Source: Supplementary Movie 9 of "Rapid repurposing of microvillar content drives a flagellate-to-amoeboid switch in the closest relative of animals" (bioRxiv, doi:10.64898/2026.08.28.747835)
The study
S. rosetta is a single-celled relative of animals that normally swims with a flagellum surrounded by a collar of microvilli. The authors squeeze living cells into a thin space, film how their shape and cytoskeleton respond, and test what calcium signalling does in this response.

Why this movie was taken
It is the drug-treated half of a pair; the other movie shows control cells under confinement. Wild-type cells were incubated for 5 min with ruthenium red, a broad-spectrum calcium channel inhibitor, before imaging under confinement. In the paper's dynamic confinement set-up, a coverslip with 2 µm micropillars is lowered by suction; the moment of confinement is not marked in the two frames checked. Single panel, grey transmitted light (the methods describe DIC), no fluorescent marker visible. The printed clock runs from 0 to 100 sec over 101 frames, about 1 s apart. Scale bar 20 µm. The treatment is not labelled in the frames; it comes from the caption.

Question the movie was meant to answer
How do the outline and shape of confined cells behave over time when this calcium channel inhibitor is present?

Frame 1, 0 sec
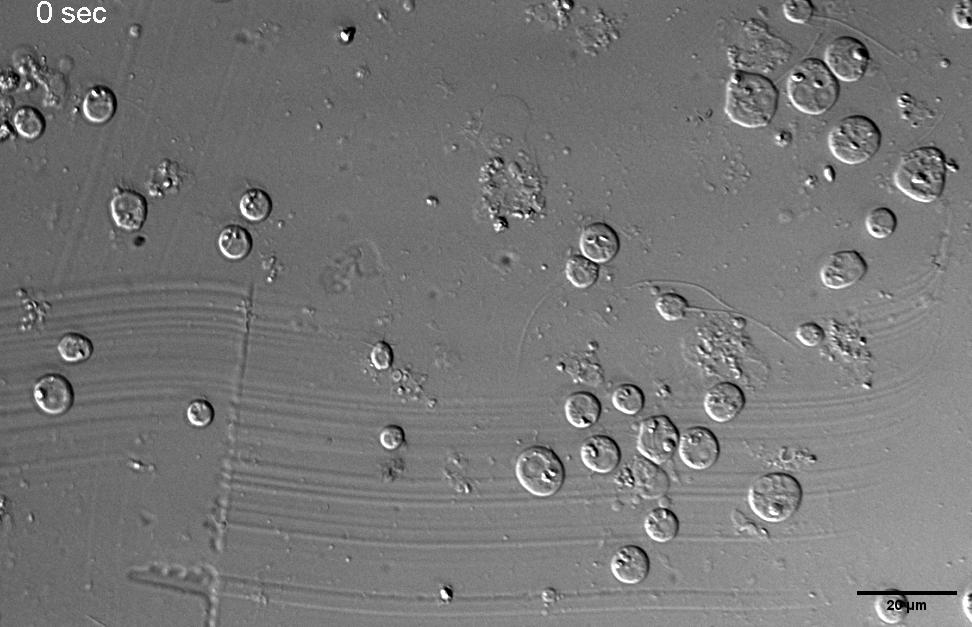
*Salpingoeca rosetta* normally swims with one flagellum, whose beat draws water through an actin-filled microvillar collar so that bacteria are trapped and eaten (PMC4012994). In the same study, swimming cells show no detectable actin cortex under the membrane; one forms within seconds of squeezing. In earlier work, squeezed cells then made an amoeboid switch: myosin II contraction raised internal pressure, the membrane bulged out as blebs, and actin re-formed beneath them and pulled them back. Calcium is a plausible link, through channels in the membrane and calcium-sensitive control of myosin. Ruthenium red should limit calcium entry, so this movie asks whether confined cells can still reshape their outlines.

At the start, most cells are quiet and nearly circular, with smooth, continuous edges and no obvious large blebs. They are about 5 to 11 µm across, often wide for cells usually near 5 µm, so many are probably already flattened, although the onset of confinement is unmarked. A few are angular, including the large cell beside a granular patch in the upper group, which could reflect contact, adhesion or local tension. Refractile granules and vacuole-like compartments fill the cell bodies. Long, thin flagella remain on or beside a few cells. Beside the flagellum of the uppermost cell run finer lines, probably microvilli of a collar not yet resorbed. Granular patches and one pale, low-contrast body are probably burst or dying cells, perhaps mixed with bacteria.

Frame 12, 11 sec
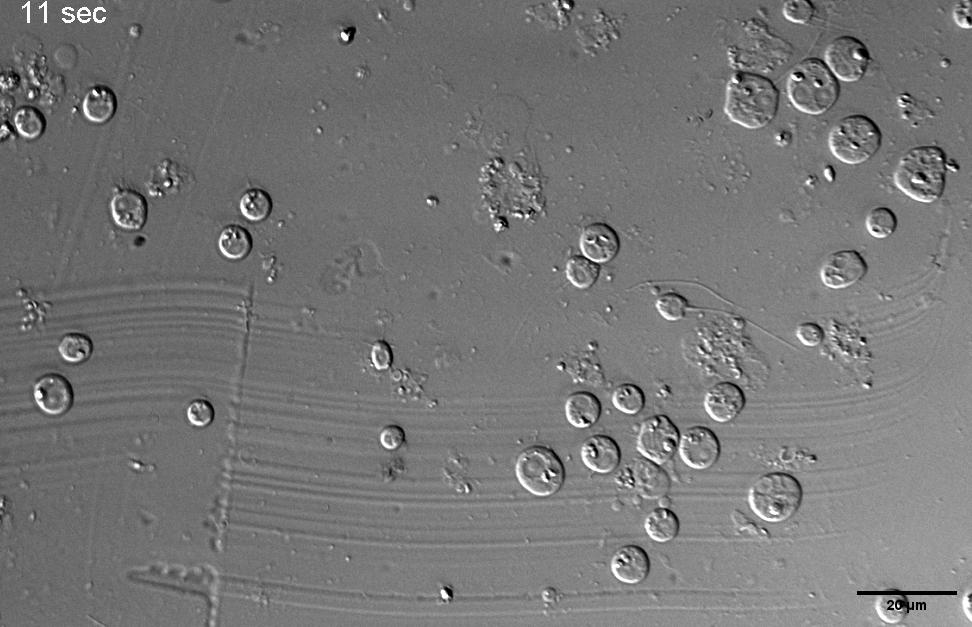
The cells nearly hold their shape through these 11 seconds: no clear bleb pushes out or pulls back, and no cell crawls away. The larger, probably flattened cells keep nearly the same width, so there is no sign of further squashing. The central cell of the lower cluster stays angular, which favours a stable cause such as contact or adhesion over active contraction; the large cell beside the granular patch only loses a little sharpness at one corner.

Blebs in other cells typically expand within seconds, so an ongoing cycle should have begun to show. The quiet fits cells that do not build enough contractile pressure when calcium entry is limited, but this movie alone cannot separate that from weak confinement or poor cell health.

Flagella are the main moving parts. The one below the touching pair changes between single frames, curved at 0, straight at 2, curved again at 3 and then partly out of focus, and the one beside the uppermost cell also shifts and fades, so some are probably still motile. Another near a small cell stays almost fixed, perhaps pinned or stuck.

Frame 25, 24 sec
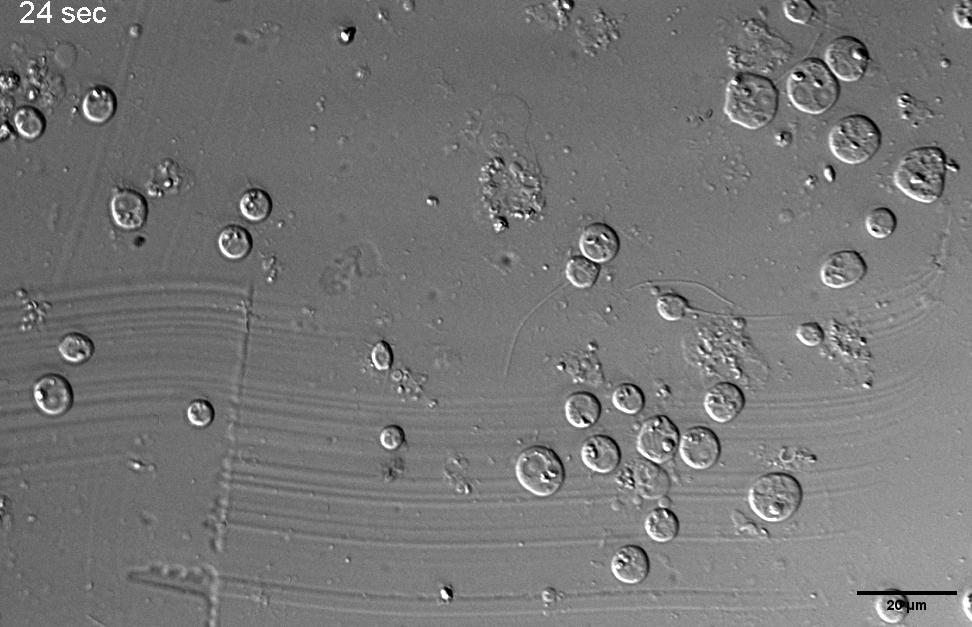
The cell bodies still hold their smooth or angular outlines at 24 seconds, with no clear bleb and no crawling, so nothing is yet driving a visible bleb cycle. Granules and vacuoles shift slightly inside some cells, which shows that the cell interior is not rigidly fixed, although thermal jostling could do this without active transport.

Two flagella behave differently. The one below the touching pair is seen as a long downward curve at 12, 14, 16, 18, 20 and 24 seconds and is faint or displaced in most frames between, so it moves and returns within a second or two. That is too fast for slow drift and fits a beat, probably driven by axonemal dynein, sampled too slowly to follow. The straight one reaching from the small cell toward its neighbour instead swings gradually until it lies at a shallower angle, while the arched filament beside the same cell stays put. This slow sweep, with the shaft sharp in single frames, suggests weak bending, hindered beating or passive drift, perhaps from the tight space or the drug.

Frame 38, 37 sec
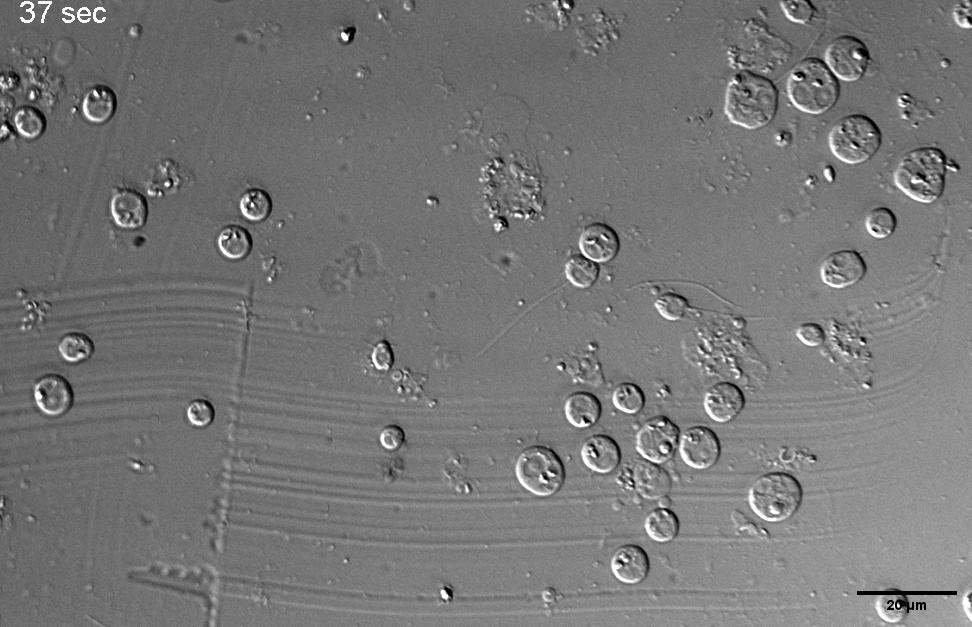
The cell edges remain quiet from 24 to 37 seconds. Round and angular cells alike nearly keep their outlines and positions, no clear bleb forms, and granules and vacuoles shift slightly inside.

One flagellum is much more active than the cell bodies. The lower cell of the touching pair holds its flagellum curved downward at 24 seconds, outward at 25, and downward again at 27. It repeats the pattern at 32 and 33 seconds, reversing within one second, and ends nearly straight by 37. Passive drift fits this poorly, because the flagellum keeps returning to the same two bends while the debris patch beside it stays put and a loose particle only wanders. Axonemal dynein is probably bending it, though one image per second is too slow to show its true beat.

If so, this cell still has ATP, and poor health becomes a weaker explanation for its smooth outline. That would fit a block specific to contraction at the cell edge, but weak confinement is not excluded. The filaments beside the small cell barely move.

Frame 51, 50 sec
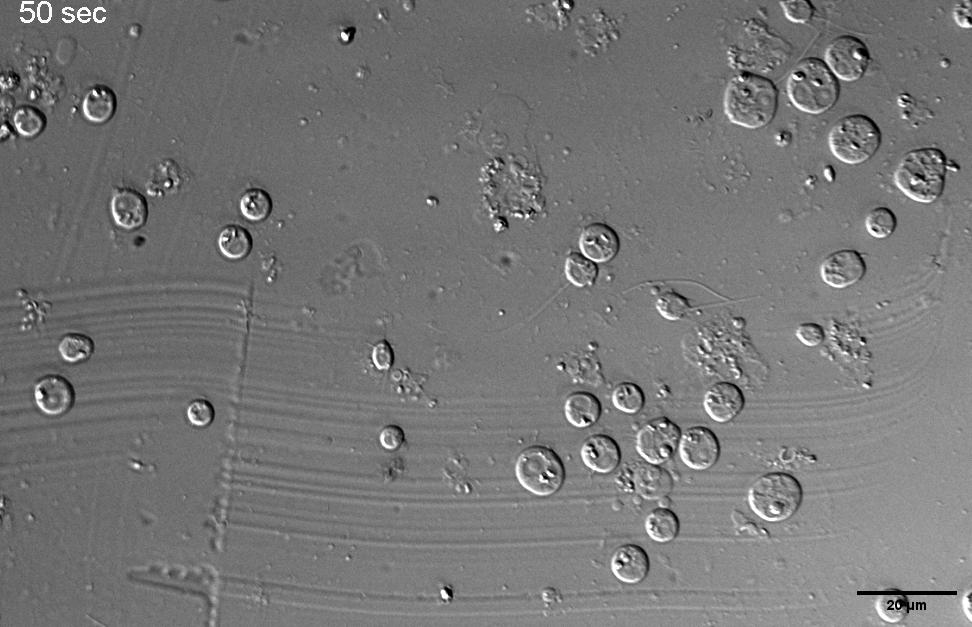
The cells still make no large bleb and do not crawl between 37 and 50 seconds, and the large flattened cells keep their smooth outlines. The lower cell of the touching pair does change: it becomes narrower and more angular, and from about 46 seconds a small rounded knob, roughly 1 µm wide, rises from its free edge, away from both the neighbour and the flagellum. The knob could be a very small bleb, a granule pressing on the membrane, or a fold exposed as the cell tilts. It is far smaller than the lobes expected of the amoeboid switch.

That cell's flagellum repeats its reversing motion. It is mostly straight at first, curves downward at 42 and again from 45 to 48 seconds, then swings its outer part away by 50. A repeated reversal strengthens the case for dynein-driven bending, and so for a living cell with ATP.

The small cell's straighter flagellum resumes its slow sweep, now crossing the arched filament, which barely shifts. The length in view also drops, from about 18 µm at 40 seconds to about 14 µm by 50, so it is either shortening or tilting out of focus.

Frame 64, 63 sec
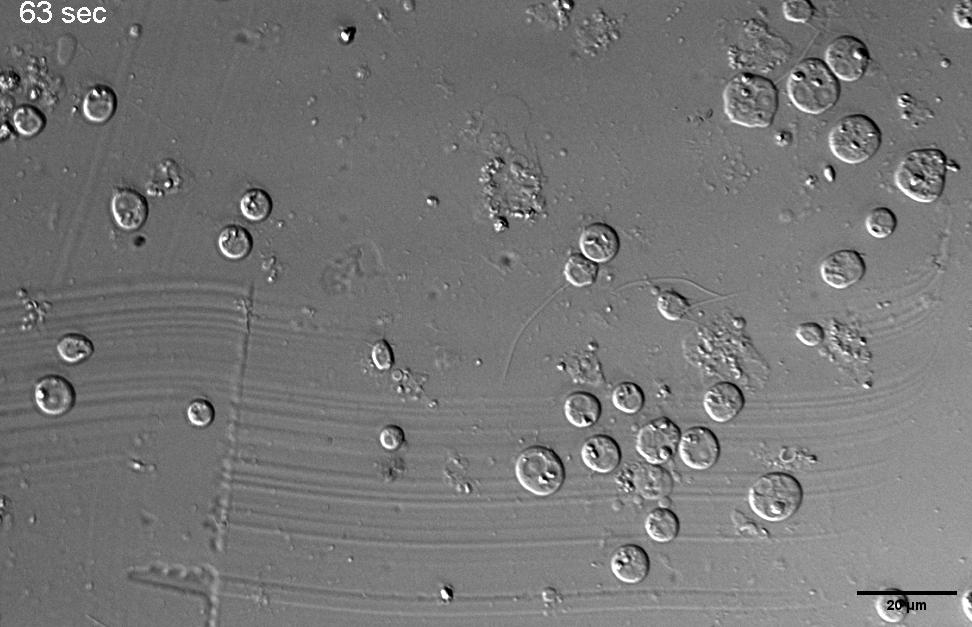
The cells still produce no large bleb and do not crawl, but two edges show small local activity. On the lower cell of the touching pair, the knob is sharpest at about 53 to 57 seconds, set off by a notch; by 63 the notch has filled and leaves a blunt corner as the cell becomes rounder. A rise and smoothing over some 15 seconds resembles a tiny, slow bleb, though a shifting granule or a rocking cell could look the same.

The large cell beside the granular patch, angular since the start, re-forms a corner on the side facing away from the patch after about 56 seconds, where it had one at 0 seconds. Weak local tension, adhesion or a slack membrane could make corners come and go like this. Ruthenium red therefore may not leave the cell edge entirely inert.

The pair's flagellum curves downward by 52 seconds, swings outward by 54, straightens and fades, then curves downward again by 63, which further supports dynein activity. The small cell's straighter flagellum turns a little further in the same direction and then slows. Around its base, fine lines spread from the cell, probably collar microvilli, so this cell has not resorbed its collar.

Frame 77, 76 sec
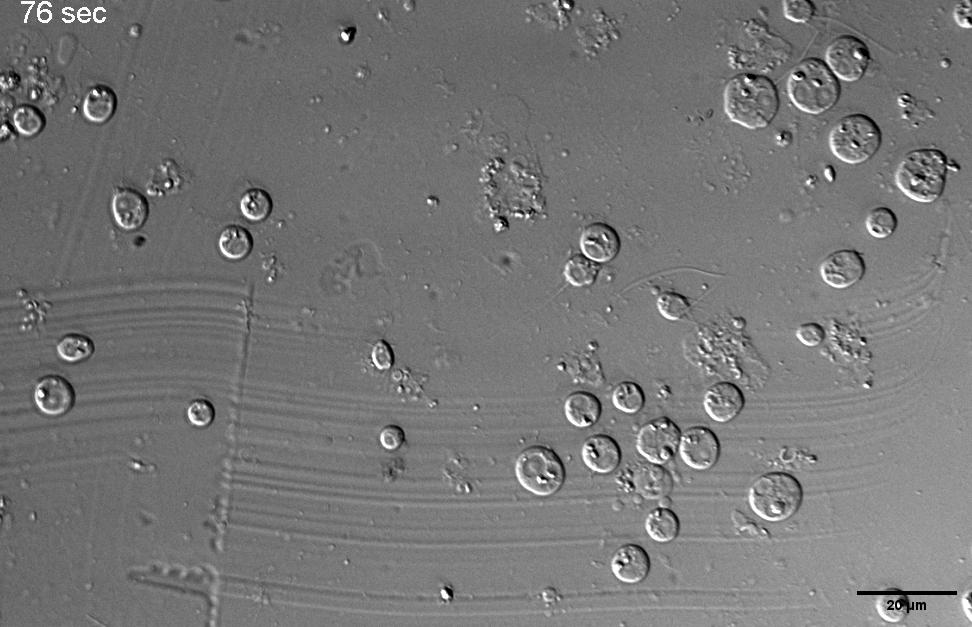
The cells still show no large bleb or crawling, so bodies have now stayed nearly quiet for 76 seconds while flagella keep moving. The large cell beside the granular patch keeps its corners, but none grows into a bump and retracts. That favours slack membrane or uneven adhesion over a building contraction.

Flagellar movement is not limited to one cell. The lower cell of the touching pair swings its flagellum outward by 65 seconds and down again by 67, then only a short stub stays in focus at 76. The uppermost cell's long flagellum points outward near 70 seconds and bends by 76, so at least two cells are probably alive with dynein working.

The small cell's straighter filament pivots steadily steeper, and the length in view falls to about 6 µm, as though it is being withdrawn or is tilting out of focus. As it turns, its tip meets the end of the arched filament, which lifts and straightens, so one may be dragging the other. Collar-like microvilli spread from the same side of this cell. The amoeboid switch would normally resorb them, so their persistence suggests that this cell has not completed it. Weak confinement still cannot be excluded.

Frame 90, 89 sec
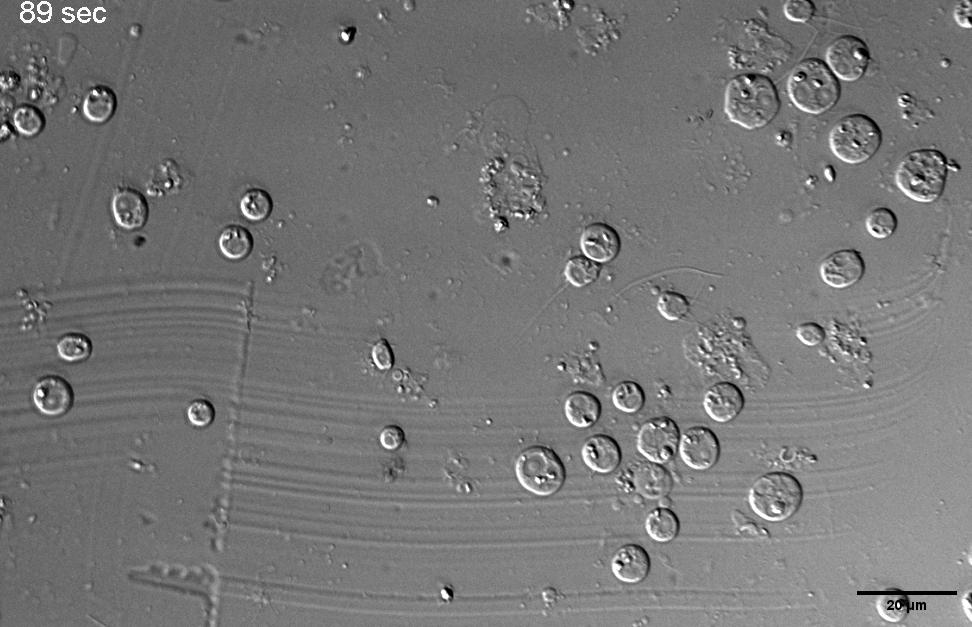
The cells still show no large bleb or crawling at 89 seconds, so nearly the whole film has passed without a visible contraction cycle. The large cell beside the granular patch swaps one corner for another along its edge, and the last trace of the knob on the touching pair's lower cell smooths away. Such small shifts fit slack membrane or uneven adhesion better than rising internal pressure.

The lower cell of the touching pair again works its flagellum: it extends as a long downward curve at 78 seconds, points outward at 79, curves down again around 85, and lies nearly straight and faint by 89. This recurrence makes continuing dynein activity likely. The uppermost cell's long flagellum has largely faded from view, probably by moving out of focus.

The small cell's straighter filament steepens until about 85 seconds, then tips slightly back, with only about 4 µm of it in view, while the arched one barely changes. The microvilli fanning from this cell remain. Persistent flagellar motion and a persistent collar fit cells held outside the amoeboid state, but only the control can show whether this confinement would otherwise cause blebbing.

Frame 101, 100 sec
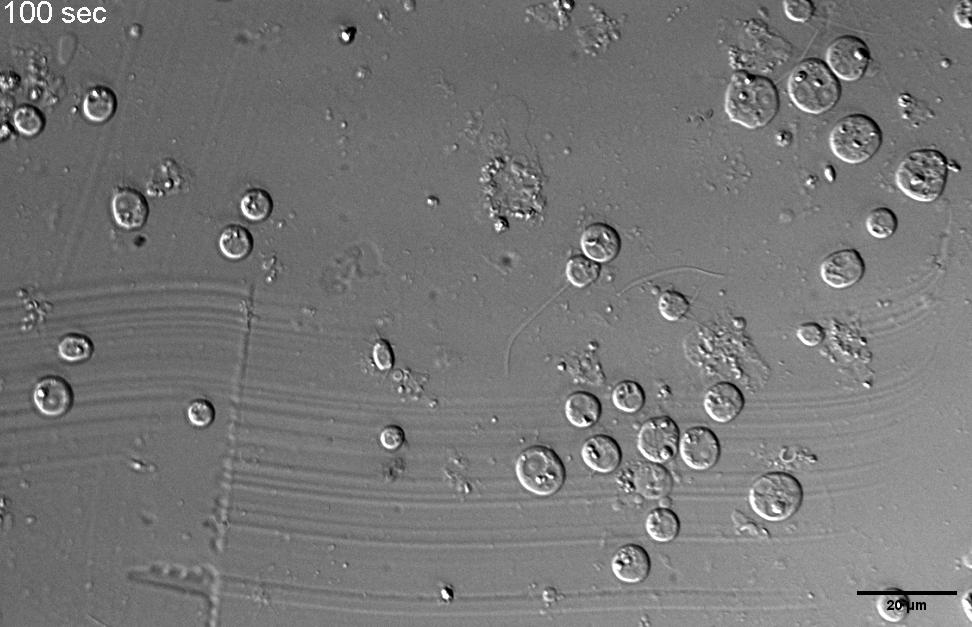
The cells finish the 100 seconds without a large bleb, a clear retraction or any crawling. One small late event breaks the quiet: between about 94 and 97 seconds the large cell beside the granular patch pushes out a bump at the edge facing the patch, about 3 µm wide and 1 µm high, which is still out at the end. Its rise within a few seconds fits a small bleb, but the same edge bulged around a granule at the start, so a granule or the neighbouring patch could also shape it. Whether it would retract is not seen.

The lower cell of the touching pair again bends its flagellum: nearly straight and faint at 89 seconds, it is a long downward curve by 100. The uppermost cell's flagellum also comes back into view. Returning bends throughout the film make passive drift unlikely and dynein-driven motion probable. The filaments beside the small cell barely move, and its microvilli still fan out.

Ruthenium red therefore leaves at least some cells alive and motile, with nearly stable outlines and, in at least one, a collar. This fits calcium entry being needed for confinement-induced contraction, but calcium was not measured here.

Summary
*S. rosetta* normally swims with a dynein-driven flagellum. In earlier work, squeezed cells instead used myosin contraction to push out blebs, which actin then pulled back. Here, with ruthenium red limiting calcium entry, the cells show no large bleb and no crawling. At 0 sec they are 5–11 µm wide, so many are probably flattened, and the large ones keep nearly the same area through 100 sec.

The shapes are not completely fixed. The lower cell of the touching pair narrows by 50 sec, carries a knob about 1 µm wide at 50–60 sec and later smooths it. The large cell beside the granular patch, angular from the start, shifts its corners and pushes out a 1 µm high bump at 94–97 sec. Several other angular cells slowly become rounder.

The lower cell of the pair repeatedly bends its flagellum down and away, often within one second. Dynein is therefore probably working, and this cell at least is alive. The small cell beside the filaments still has fine collar-like microvilli at the end.

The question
Confined cells exposed to ruthenium red keep nearly stable, mostly round outlines for 100 seconds. The exceptions are gradual rounding, shifting corners, one small knob that came and went over some 15 seconds or more, and one late small bump.

In the paired control film, many cells are already lobed at 0 sec, and knobs about as small as these, and larger ones, keep rising and moving. Edges there changed about twice as much between views 7 sec apart (median of 29 cells, against 31 here). The same kind of set-up can therefore cause sustained blebbing, and the drug-treated cells lack it. This makes weak confinement less likely, but the gap height was not measured in either film, the onset is not visible, and the drug may act elsewhere. The two films support a need for calcium entry without proving it; calcium was not measured here.

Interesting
First, the small knob and the late bump look like tiny blebs. Ruthenium red may reduce contraction without abolishing it. I am fairly sure of both shape changes, less sure that they are blebs rather than granules pressing on the membrane. Actin and myosin markers would test this.

Second, the small cell keeps a fan of microvilli while the flagellum on the same side goes from about 22 µm in view at 30 sec to about 4 µm after 85. In the study's other films, squeezed cells resorb microvilli over about a minute, so the collar seems held back from the switch. The flagellum may be retracting, as reported in earlier confinement work, or tilting out of focus. The microvilli may also splay because they have softened: removing calcium with EGTA costs *S. rosetta* microvilli their rigidity (PMC4012994). That link is a guess. Membrane and tubulin markers imaged through depth would decide.

Third, the central cell of the lower cluster and two angular cells of the upper group become rounder between 0 and 100 sec. They may be losing adhesion or relaxing after an earlier contraction. I am moderately sure of the change, much less of the cause. Filming from before confinement would test it.

